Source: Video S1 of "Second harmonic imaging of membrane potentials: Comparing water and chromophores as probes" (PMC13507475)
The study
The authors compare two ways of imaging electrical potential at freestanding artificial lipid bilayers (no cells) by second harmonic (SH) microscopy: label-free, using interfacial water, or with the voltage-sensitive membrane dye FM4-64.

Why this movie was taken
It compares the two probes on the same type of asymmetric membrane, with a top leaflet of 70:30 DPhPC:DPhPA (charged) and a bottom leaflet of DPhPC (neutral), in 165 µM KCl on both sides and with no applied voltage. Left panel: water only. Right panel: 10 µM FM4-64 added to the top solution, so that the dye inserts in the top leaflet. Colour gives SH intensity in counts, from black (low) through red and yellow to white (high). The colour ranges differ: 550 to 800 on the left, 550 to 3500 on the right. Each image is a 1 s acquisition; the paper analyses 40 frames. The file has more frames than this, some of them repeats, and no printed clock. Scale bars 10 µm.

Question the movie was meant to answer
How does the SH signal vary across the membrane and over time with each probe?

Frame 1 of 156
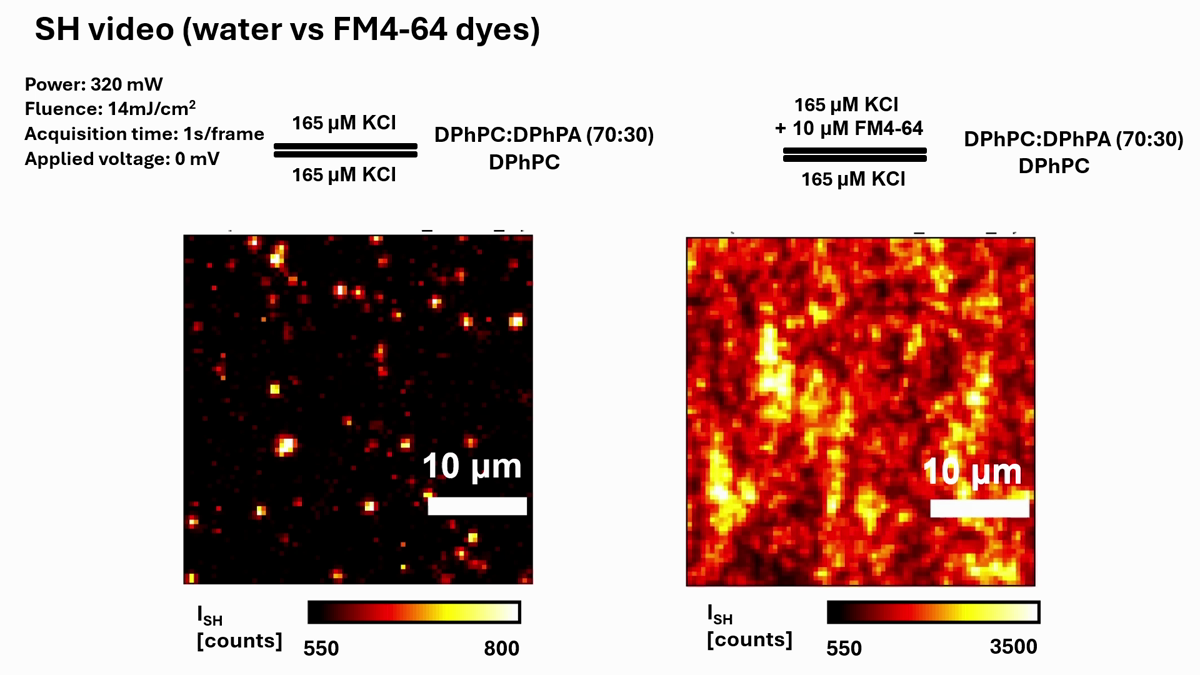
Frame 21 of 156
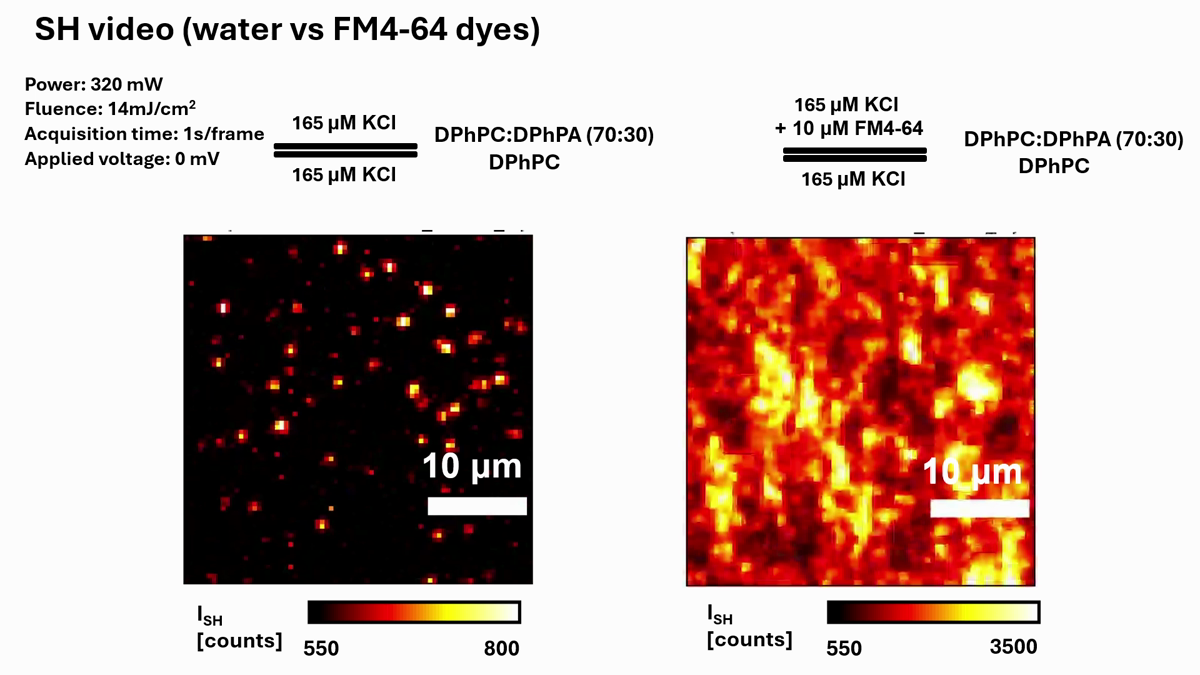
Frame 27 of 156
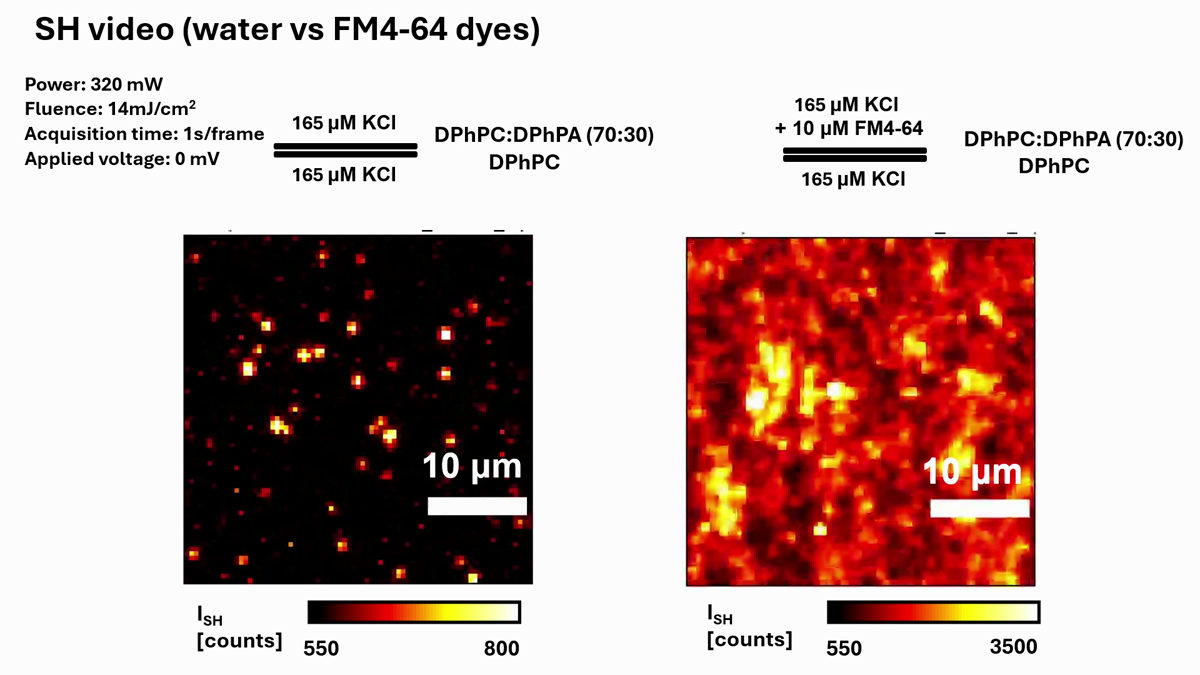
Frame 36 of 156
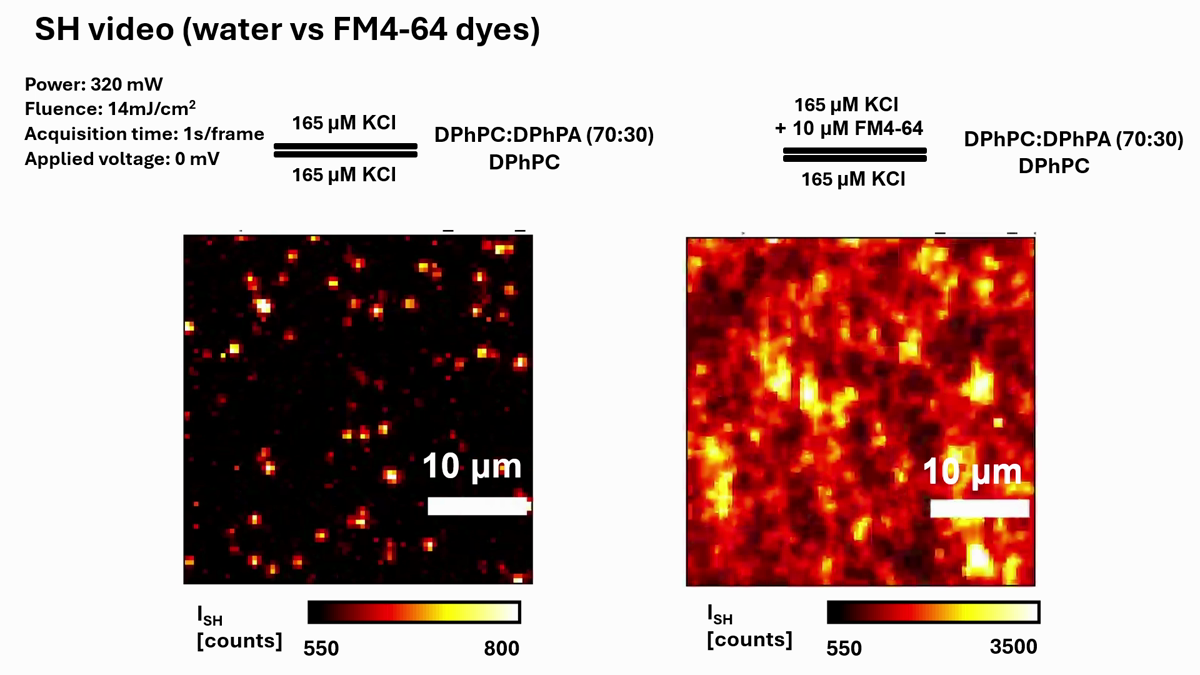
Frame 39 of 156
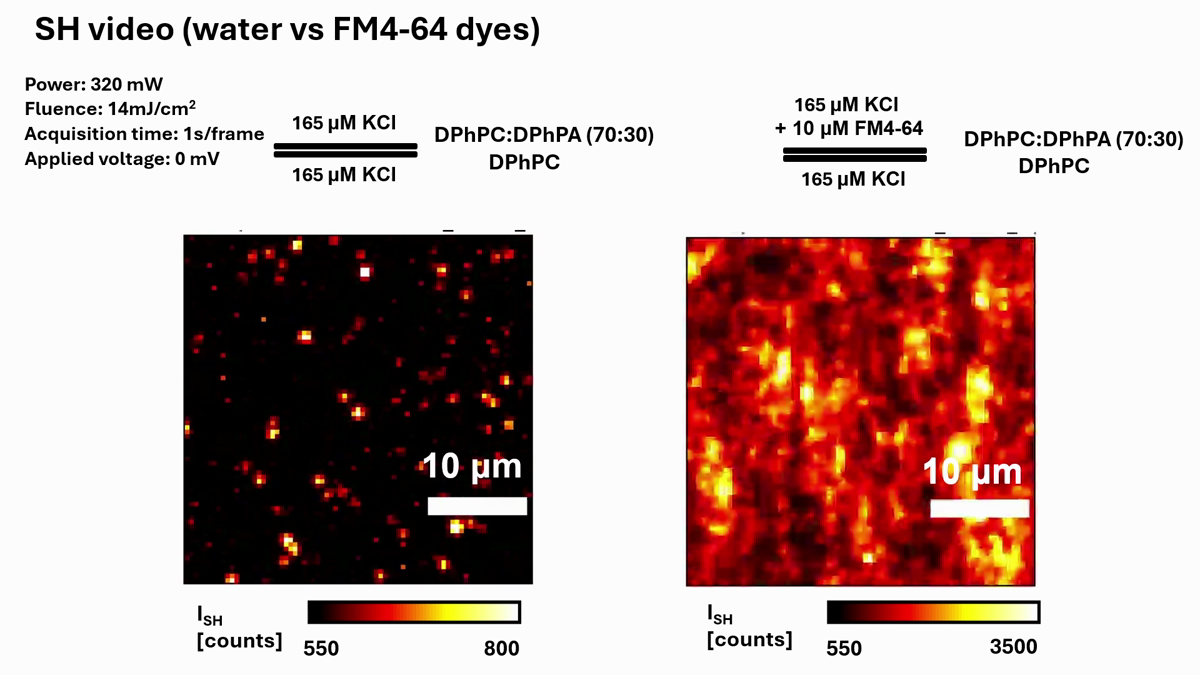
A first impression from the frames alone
The FM4-64 map outlasts the time free dye should need to spread. Seen: the same bright neighbourhoods and dim gaps recur from frame 1 to frame 152 while their edges change each second. The earlier analysis gave a first-half to second-half correlation of 0.94. Known from the work cited in the notes: a free lipid dye in freestanding DPhPC moves several micrometres per second. Inference: the place is fixed, not a particular group of molecules. Sites of preferred curvature, trapped solvent, lipid charge or dye orientation could do this, with dye exchanging through them. A fixed illumination pattern is the strongest competing explanation.

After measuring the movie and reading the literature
Bright dye map stays put on fluid membrane
On one dye-labelled artificial membrane the bright and dim regions keep their layout for about 48 seconds, far longer than freely mixing molecules should; the paper already reports this persistence, and its cause is untested.

The tests that would name the cause could not be run: bleaching recovery, moving the membrane under the beam, a flat reference and a second membrane. What follows is one field of one membrane.

The lasting map is real. In 48 of 48 distinct FM4-64 images it matches the mean of the others (r 0.67-0.79). Images correlate at 0.59 one second apart and still 0.51-0.54 at 40-47 s; water images never exceed 0.03. Only about 56% of the variance in an image is standing; the rest changes each second.

Free lipid probes in DPhPC move at roughly 5-20 µm²/s. Spreading the observed map numerically at 5 µm²/s leaves 30% of its contrast after 1 s and none at 40 s. Measured contrast does not fall in counts (373 to 391), although relative to brightness it wanders between 0.34 and 0.41. So this is not a chance patch of freely mixing dye. FM4-64's own mobility here is unknown. 'The place is fixed, not the molecules' is untested, and immobile dye would look the same.

A fixed light pattern was the first reader's strongest rival. Multiplied into the water signal it would give a water-to-dye correlation of 0.48, or 0.17 at quarter strength; observed is 0.03, null SD 0.04. Allowing for offset fields, the best match (0.21) is within the null (largest 0.24), while injected patterns were recovered at 0.39-0.73. The map also slides about 0.3 µm in x in 8 of 8 tiles while borders and grid stay still; this excludes the detector, not a drifting or different beam. In y only 6 of 8 tiles agree. Correcting drift lifts long-lag correlation from 0.525 to 0.584, near the short-lag 0.606, but some local remodelling remains (z SD 1.38 against about 1.1).

Persistence is already published: the text says the domains persist in the same areas, Fig. 3C plots the plateau to 40 s, and Supplement S2 uses it to reject a potential reading. The authors assign it to dye density and orientation. Left over are a diffusion comparison, a shared-pattern test, and a footnote, inferred from the decoded movie: part of the slow fall in Fig. 3C may be drift. Fig. S1 draws DPhPA with unbranched chains; probably a drawing matter, but worth asking, since such a lipid could form ordered domains. Curvature, trapped solvent and lipid charge remain untested.

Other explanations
1. Detector or fixed gain pattern: contradicted by drift in 8 of 8 tiles and absence in water. 3%.
2. Illumination or scattered-light pattern: a shared one is contradicted by the injection test, with or without field offset. Survives if beam or field differed more than 10 cells between recordings, or if the beam drifted. For it: local fluctuation scales with local mean (CV 0.34-0.37 in 7 of 8 brightness bins, the top bin is clipped), but uneven dye would give this too. 15%.
3. Immobile dye islands or aggregates, in or on the membrane, as the whole cause: fits everything measured; the paper mentions possible islands; no test here separates it. 15%.
4. Trapped hexadecane: authors waited about 1000 s and report solvent-free capacitance; small lenses not excluded by a mean value. 5%.
5. Video compression or repeats: repeats were collapsed; authors' Fig. 3C plateau is 0.48 to 0.43. Compression may add to the small lag-1 residual correlation of 0.058. Under 2%.
Lead within the best explanation or rival 3, not a test: Fig. S1 draws DPhPA with straight chains and DPhPC with branched chains. This may be a drawing error; if literal, the saturated straight-chain lipid could form ordered domains.

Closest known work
Nearest: PMC13507475 (opened), the source: same movie, same persistence, plotted and assigned to chromophore structuring. Left as new: the diffusion comparison, the shared-pattern test and the 0.3 µm drift, all minor and from one membrane.
PMC12750401 (opened, passages): Cy5-lipid in freestanding DPhPC, 11 µm²/s, published range about 5-20. Different probe, octane solvent, no PA.
PMC11192074 (opened, passages): over 90% Brownian tracks in freestanding bilayers; ordered/disordered domains in DPhPC:DSPC:cholesterol. Different lipid mix.
PMC9814626, PMC11273352 (opened, passages): same laboratory, water SH imaging of membrane fluctuations without dye; not a standing dye map.
PMC9687397 (opened, passages): PA accumulates at curved tubules in a supported system; only a possible cause.
PMC11348069 (abstract only): cationic peptide rearranges PS-rich domains on freestanding bilayers.

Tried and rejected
Water persistence: single-image r at most 0.03; with 4-cell smoothing odd-even r is 0.82, so water has a repeatable broad unevenness, but it does not match the FM4-64 map significantly (r 0.11, p 0.36). This shows that some fixed broad pattern exists in the water panel. SD-versus-mean (log-log slope 0.74) cannot separate illumination from density and is clipped at the top. Perfectly rigid drift: supported in x, not shown in y. Drift as the whole cause of slow change: rejected, a residue remains. A library error stopped one script; replaced by direct search. Searches for solvent lenses, styryl-dye SHG domains and PA clusters gave no direct match. The paper and supplement were opened before measuring, so measurements were not blind.

